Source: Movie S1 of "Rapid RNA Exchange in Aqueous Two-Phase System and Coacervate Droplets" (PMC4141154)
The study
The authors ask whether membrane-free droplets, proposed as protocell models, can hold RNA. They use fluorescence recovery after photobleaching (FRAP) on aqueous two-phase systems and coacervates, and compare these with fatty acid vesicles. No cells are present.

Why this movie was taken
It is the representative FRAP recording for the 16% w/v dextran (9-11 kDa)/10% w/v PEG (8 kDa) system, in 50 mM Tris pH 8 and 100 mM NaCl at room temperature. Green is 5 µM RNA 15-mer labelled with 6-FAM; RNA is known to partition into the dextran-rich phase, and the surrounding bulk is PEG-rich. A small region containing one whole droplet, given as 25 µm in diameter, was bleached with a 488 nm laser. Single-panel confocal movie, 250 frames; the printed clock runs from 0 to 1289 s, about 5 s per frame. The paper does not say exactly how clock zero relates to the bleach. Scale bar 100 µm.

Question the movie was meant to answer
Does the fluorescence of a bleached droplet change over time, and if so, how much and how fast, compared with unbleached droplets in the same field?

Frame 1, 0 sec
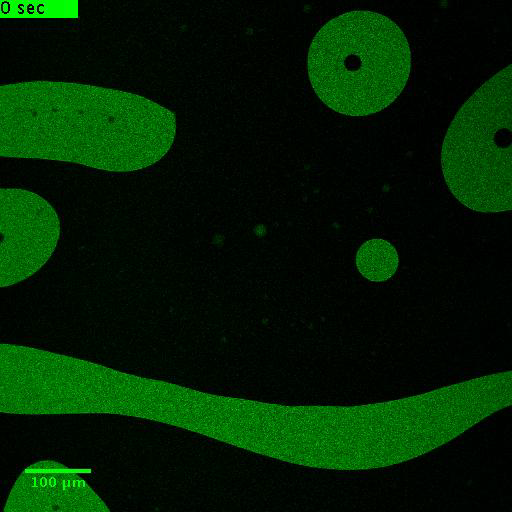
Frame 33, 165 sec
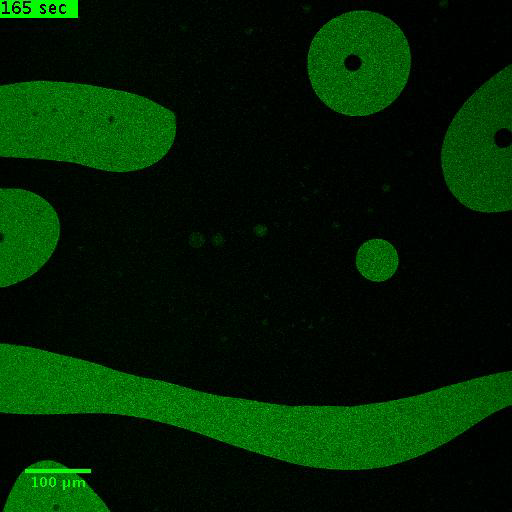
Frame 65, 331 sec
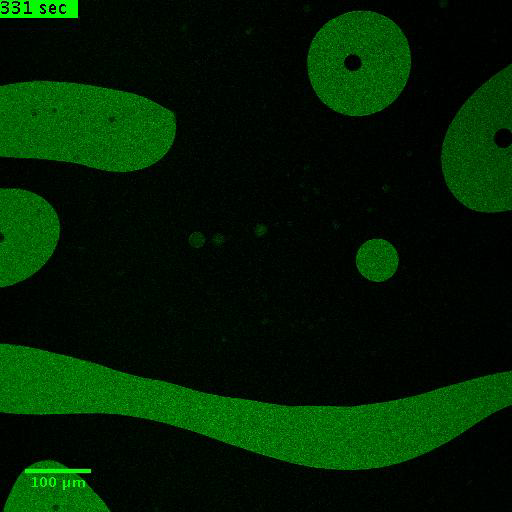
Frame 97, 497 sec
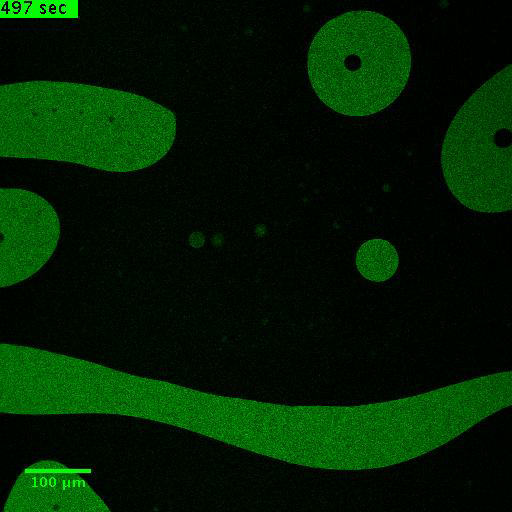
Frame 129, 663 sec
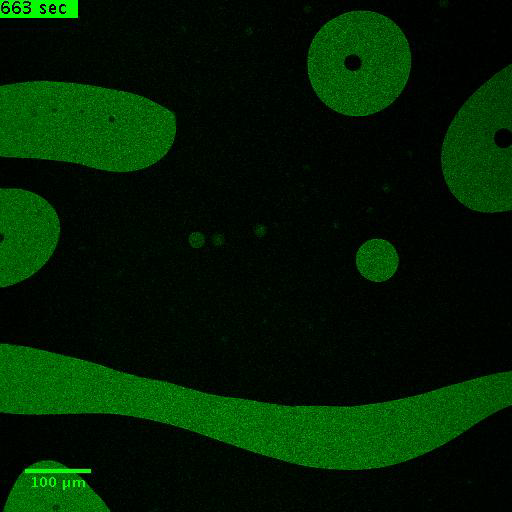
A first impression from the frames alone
A membrane-free droplet takes minutes to refill with a short RNA, and its interior shows no inward-moving front. Seen: the droplet starts almost dark and brightens across its whole width, without a bright rim, fusion or movement. Half of the visible rise takes about 230 s (about 315 s after correcting for field fading), and a slow gain lasts to about 1160 s. Established: a 15-mer should cross 25 µm of dilute polymer solution in seconds to tens of seconds. Inference: mixing inside the droplet is not the slow step. Supply is slow, either because RNA is scarce in the PEG-rich phase (strong partitioning) or because the interface resists crossing. If partitioning is the cause, the property that concentrates RNA also lengthens its residence, so a protocell would trade accumulation against exchange speed through one parameter.

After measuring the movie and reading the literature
Slow RNA refill comes through a depleted bath
A bleached RNA-rich droplet refills over many minutes with its inside staying evenly mixed, while the fluid around it also starts short of fluorescent RNA and refills over the same minutes, which suggests that supply from outside, and not mixing inside, is slow.

The observation holds for the one droplet recorded in S1. It starts at background level and brightens for the whole recording without moving, fusing or losing focus. Half of the visible rise takes 238 s, or 300 s after correcting for fading; exponential fits give 397-414 s, near the paper's 376 s. It is still rising at the end. Core and rim brighten together (ratio 1.02 to 1.26, final 1.14), whereas a droplet limited by its own interior would show a dark core. The measure is able to find a lag: in S3 the core starts at 0.79 of the rim. So internal mixing is not the slow step in S1, but an even interior is not a rule for all these systems.

The first reader left open scarce RNA outside or a resistant interface. No dataset here can settle that fully: the needed size series, diffusion measurement and half-bleach are missing. The movie does add evidence. A dark halo surrounds the droplet at the start, about half the bulk signal at its edge; none of 60 control positions is as dark. It fades over roughly 300-500 s, though by 310 s it lies within the control range. The adjacent small droplet also recovers, and glare cannot explain it. Halos appear in both other movies where the bulk is bright enough (S2, S3). In S3 the bulk beside the bleached droplet begins at 0.40-0.55 of its late level, against 0.97-1.00 beside an unbleached one.

In a simple spherical model, interface resistance with an intact bath fits the refill but not the halo; bulk supply from a bleached neighbourhood fits both better. Mixed control is not excluded, the fitted diffusion is low (0.6-1.3 µm2/s), and the model halo fades too slowly. Published 15-mer times rise as about diameter^2.3, favouring bulk supply, but rest on two size groups; 50-mer times rise linearly, favouring an interface, but on three sizes. The proposed trade-off through partitioning alone is not supported across the paper's systems (Tables S1 and S3).

The refill curve is in Fig. 1a and Fig. S7, and the authors suggest size or distance as causes. They aimed to limit collateral bleaching; here some occurred. A published formula already separates the three slow steps, and RNA coacervate work already ties partition to refill time. What remains is a modest caution: this droplet's refill time may overstate how long RNA stays inside.

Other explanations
Mixed bulk supply and interface resistance: 0.20. Not excluded (K=20 fit). For it: the 50-mer in the same system (Table S4, 5 runs, 3 sizes) gives tau/diameter 9.2-9.6 s/µm, exponent 1.02±0.03. Against: a constant 36 s plus 0.58 d^2 fits within 3.5 s.
Interface resistance alone, bath intact: 0.05. Explains even interior and refill, but model halo 0.1 to -0.6 vs -4.4 seen; predicts times as diameter, against 2.3 for the 15-mer. A bleached bath plus a dominant interface was tested only within the mixed fits.
Simple bulk supply with an intact bath: 0.04. Fits neither the refill (74/50) nor the early halo.
Slow mixing inside: 0.02 for S1; not excluded as a contributor in S3.
Focus drift, movement, fusion: 0.02.
Halo is glare or field trend: about 0.05. Against: flat bulk around the bright recovered droplet, controls. For: a few grey levels in a compressed movie, broad left-right trend in the bulk, weaker left half.

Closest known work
Nearest: PMC11424094 (opened, passages), eLife 2024: refill time = inside term + partition x R^2/(3 D_dilute) + R/(3 kappa). This already contains the first reader's partition-versus-interface argument and size test. Left as new: only its application to this dextran/PEG recording, plus the halo and the neighbour.
PMC4141154 (source, opened): same recording and refill curve; lacks interior profile, halo and mechanism.
PMC8580480 (opened, passages): eLife 2021; spatial FRAP of condensates, interface level depends on outside diffusion and neighbours; includes PLYS/ATP, not dextran/PEG in what I read.
PMC6128941 (opened, passages): RNA in coacervates; 12-mer with lower partition refills faster than 39-mer with higher partition, attributed there to low outside RNA, slow transfer or immobilised RNA. The partition-residence idea for RNA protocells is thus in print.
PMC13645380 (opened, passages): size scaling separates rate-limiting steps; DNA nanostars.
PMC9758202 (abstract only): half-bleach test.

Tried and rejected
A mid-droplet reference was first wrongly centred (the 'corr D' fit in a check is meaningless); replaced in a check. The first joint fit did not subtract the late image as the data did; redone in a check after a bounds error in a check. Plain ring averages mix in a field trend; a smooth field plus 1/r fit with controls was used. A second S3 control droplet returned no usable pixels. The one-parameter trade-off across systems: tau/d^2 does not rise with partition (dextran 7.8-fold 0.33-0.87 s/µm2; DEAE about 100-fold 0.30-0.37; dextran-sulfate 24-fold about 0.06; arithmetic from Tables S1 and S3), though viscosity and geometry differ. My earlier statement that the S3 interior is even throughout was wrong: tau is equal for core and rim, but the core starts lower.

